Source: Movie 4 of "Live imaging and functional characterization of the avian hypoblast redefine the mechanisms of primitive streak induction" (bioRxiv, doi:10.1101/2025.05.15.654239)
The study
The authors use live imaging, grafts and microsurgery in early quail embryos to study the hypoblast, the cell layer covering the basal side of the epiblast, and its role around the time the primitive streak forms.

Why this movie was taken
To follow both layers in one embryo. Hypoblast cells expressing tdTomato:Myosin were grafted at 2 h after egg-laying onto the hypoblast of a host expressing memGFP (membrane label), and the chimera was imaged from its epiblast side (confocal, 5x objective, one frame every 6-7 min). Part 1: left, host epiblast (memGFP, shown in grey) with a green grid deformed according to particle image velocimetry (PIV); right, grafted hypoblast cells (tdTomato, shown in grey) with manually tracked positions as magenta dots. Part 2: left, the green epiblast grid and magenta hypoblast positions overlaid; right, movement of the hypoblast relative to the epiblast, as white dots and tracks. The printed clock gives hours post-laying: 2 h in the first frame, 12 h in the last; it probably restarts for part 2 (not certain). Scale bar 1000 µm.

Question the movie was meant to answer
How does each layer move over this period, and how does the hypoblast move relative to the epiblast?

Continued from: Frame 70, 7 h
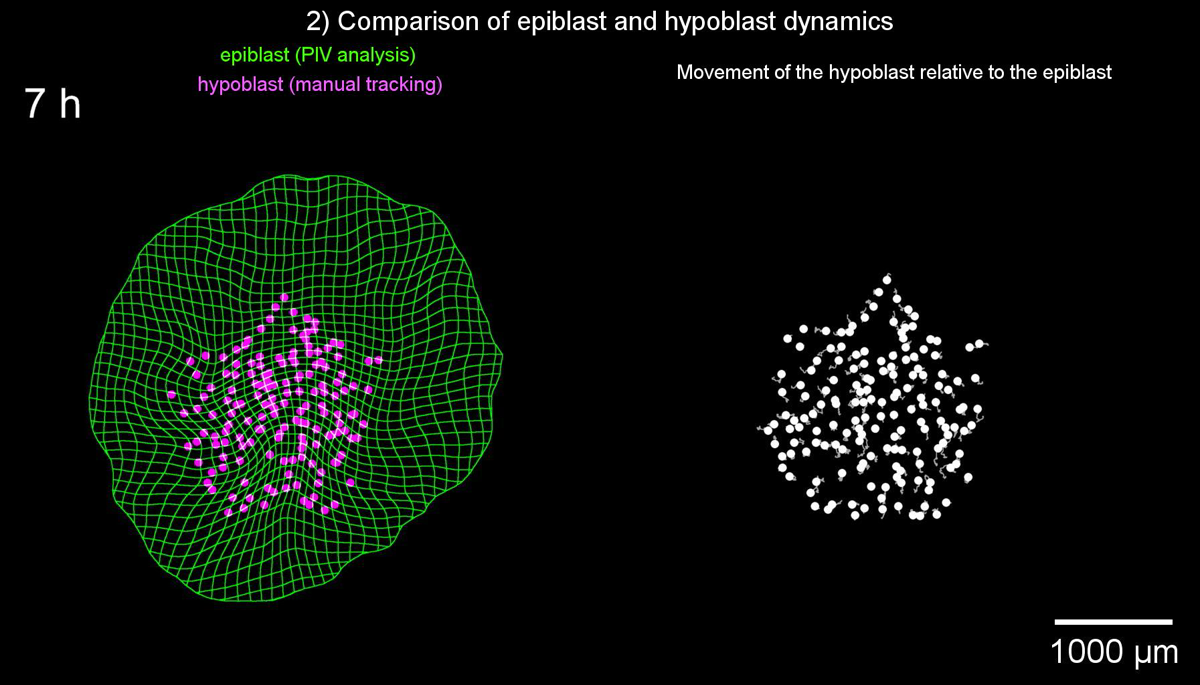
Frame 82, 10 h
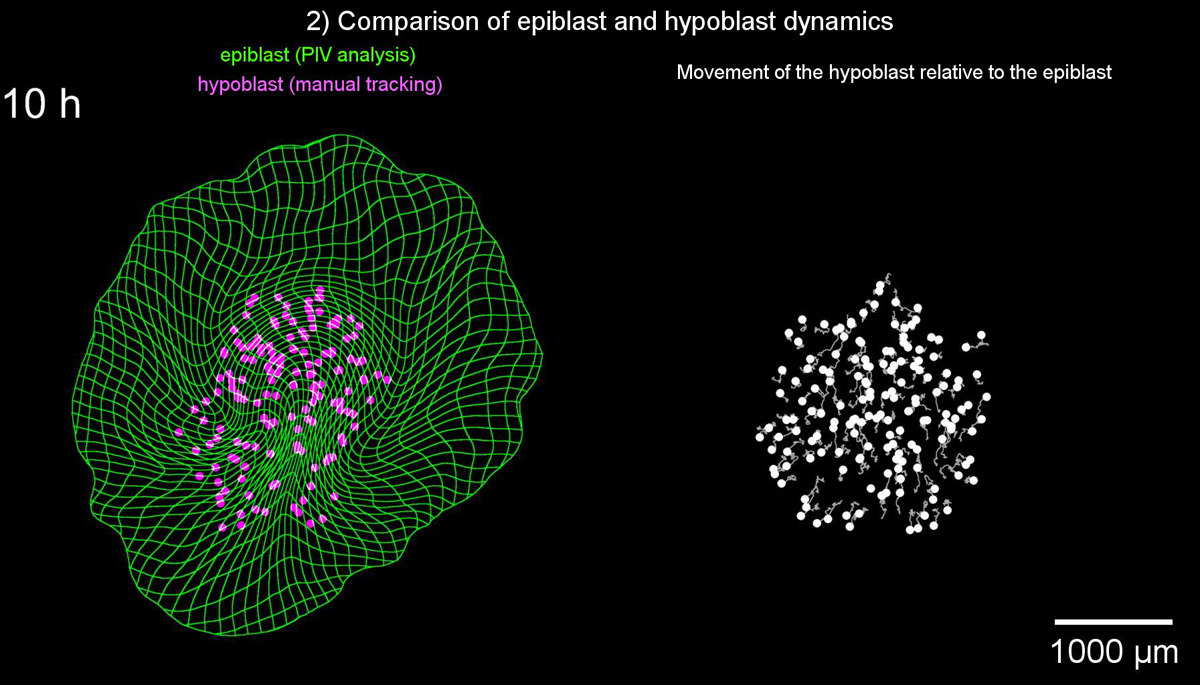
The hypoblast is now visibly deformed by the epiblast's convergence and extension, while slip between the layers grows modestly. Between 7 and 10 h, the epiblast packs tightly along the posterior midline and arches ahead of it. The original hypoblast tip is swept about 250 µm sideways, and cells on one anterior shoulder advance by a similar distance past it, turning the pointed front into a broad arc. With epiblast motion subtracted, these cells shift by only about 50–70 µm, and the relative field keeps its pointed tip and much of its earlier outline. Carriage therefore explains most of the fanning, with little sign of active anterior spreading.

Relative tracks lengthen most clearly in the centre and posterior, some reaching roughly 200–270 µm, without a shared anterior heading. At the rear and flanks they are no longer mixed: most cells there slip outward by about 50–60 µm, the rear ones against a slight forward pull of the epiblast. A hypoblast that resists being drawn into the convergence would do this, and so would a sheet starting to expand; accumulated PIV error where strain is steep could add to it.

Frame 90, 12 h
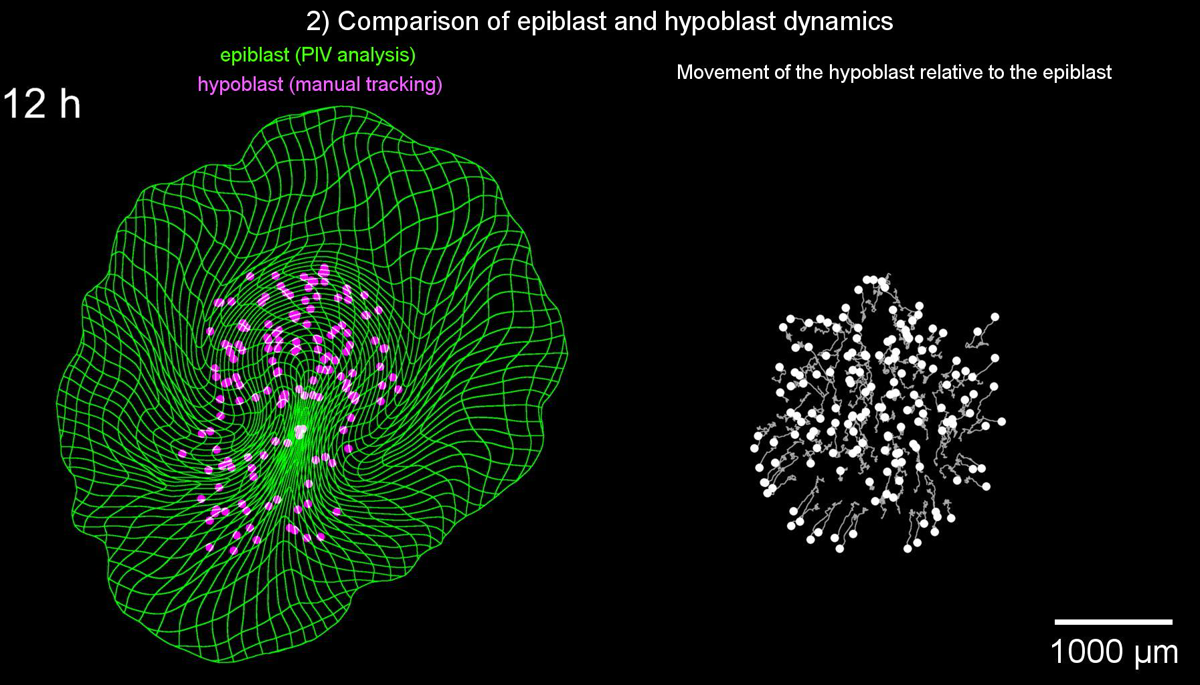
The epiblast keeps carrying the hypoblast in its swirling flow to 12 h, but the hypoblast now also spreads outward across it on every side. The epiblast packs its probable streak midline into a very narrow band, with a few hypoblast cells clustered beneath it. The hypoblast lengthens from about 2.0 to 2.4 mm, and its anterior cells advance by roughly 170 µm. About half of that advance remains once epiblast motion is subtracted, so the front is both carried and spreading.

The rear slips outward by about 100 µm and the flanks by 50–120 µm, extending the outward slip already present at the rear and flanks by 10 h; the front has now joined it. Rotation is shared between the layers, whereas this expansion is not. Lagging behind midline convergence could widen the hypoblast, but would not lengthen it more than the epiblast beside it, so growth in hypoblast area, perhaps by cells flattening and spreading, is the likelier main cause. In the study's companion experiment, a hypoblast separated from the epiblast by a filter loses the convergence yet still enlarges by about a fifth between 7 and 12 h. PIV error in the compressed midline could inflate slip there, but not easily at the front and flanks, where the grid is clear. The motion supports passive carriage plus a smaller expansion of the hypoblast itself.

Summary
The epiblast and hypoblast are stacked sheets, and most hypoblast movement here follows the epiblast. From 2 to about 5 h both layers barely move, at 15–30 µm per hour; from 7 h both flow at roughly 80–100 µm per hour. By 7 h epiblast from both flanks converges on the probable posterior midline. By 9 h the tissue bends into paired swirls, and by 12 h it is packed into a narrow, elongated band where the streak is expected, with a rounded cap ahead of it. Other work attributes such flow to actomyosin contraction at the margin (PMC11424473) and cell intercalation; neither is measured here. The disc meanwhile widens from about 3.2 to 4.4 mm.

Tracked hypoblast cells narrow with the converging tissue until about 7–9 h, then fan out anteriorly and spread rearward; the field lengthens from about 2.0 to 2.4 mm. With epiblast motion removed, relative tracks stay short and mixed to 7 h. Rear and flank cells slip outward by 10 h, and by 12 h the front does too. The hypoblast thus shares the epiblast's rotation but adds an expansion of its own.

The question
The movie answers how each layer moves clearly, for one embryo. The epiblast swirls, converges and extends (part 1, 9 and 12 h), and the hypoblast deforms with it. A typical tracked cell moves about 500 µm in 10 h but only about 150 µm relative to the epiblast. That residue is small and mixed at 7 h, then outward: at 12 h tracks reach up to about 370 µm and point away from the centre at front, flanks and rear, with no shared anterior heading and almost no rotation. This fits a hypoblast carried by the epiblast while expanding in area, rather than one crawling forward.

It answers only partly why they move so. Co-movement alone does not show which layer drives the other; the companion filter movie, in which a separated hypoblast hardly converges, indicates that the epiblast does. Lag behind convergence may add to the sideways slip, and PIV error is likeliest where the grid is most compressed.

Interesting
1. Rotation is shared but expansion is not: outward slip starts at the rear and flanks before 10 h and reaches the front by 12 h. The hypoblast may spread by cell flattening, growth or edge crawling, while lag could add to it. The pattern is fairly clear; its cause is uncertain. Hypoblast cell area and division could be followed with both layers tracked, with and without contact, and laminin or integrin function perturbed.

2. Labelled hypoblast becomes sparse beside and around the streak band by 12 h, between the anterior arc and the rear group. Stretching, displacement by ingressing cells, or lost fluorescence could explain this. Confidence is low, because host hypoblast is unlabelled. A fully labelled hypoblast, with sections stained for ingressing cells, would separate these.

3. The disc's area nearly doubles, with outer grid cells stretching most, while the hypoblast field does not widen. In other work the edge migrates on the vitelline membrane and tenses the sheet (PMC11424473), which probably pulls the periphery outward here, with cells thinning or dividing. The expansion is certain, its source is not. Cell area, thickness and division could be measured after cutting away the edge.

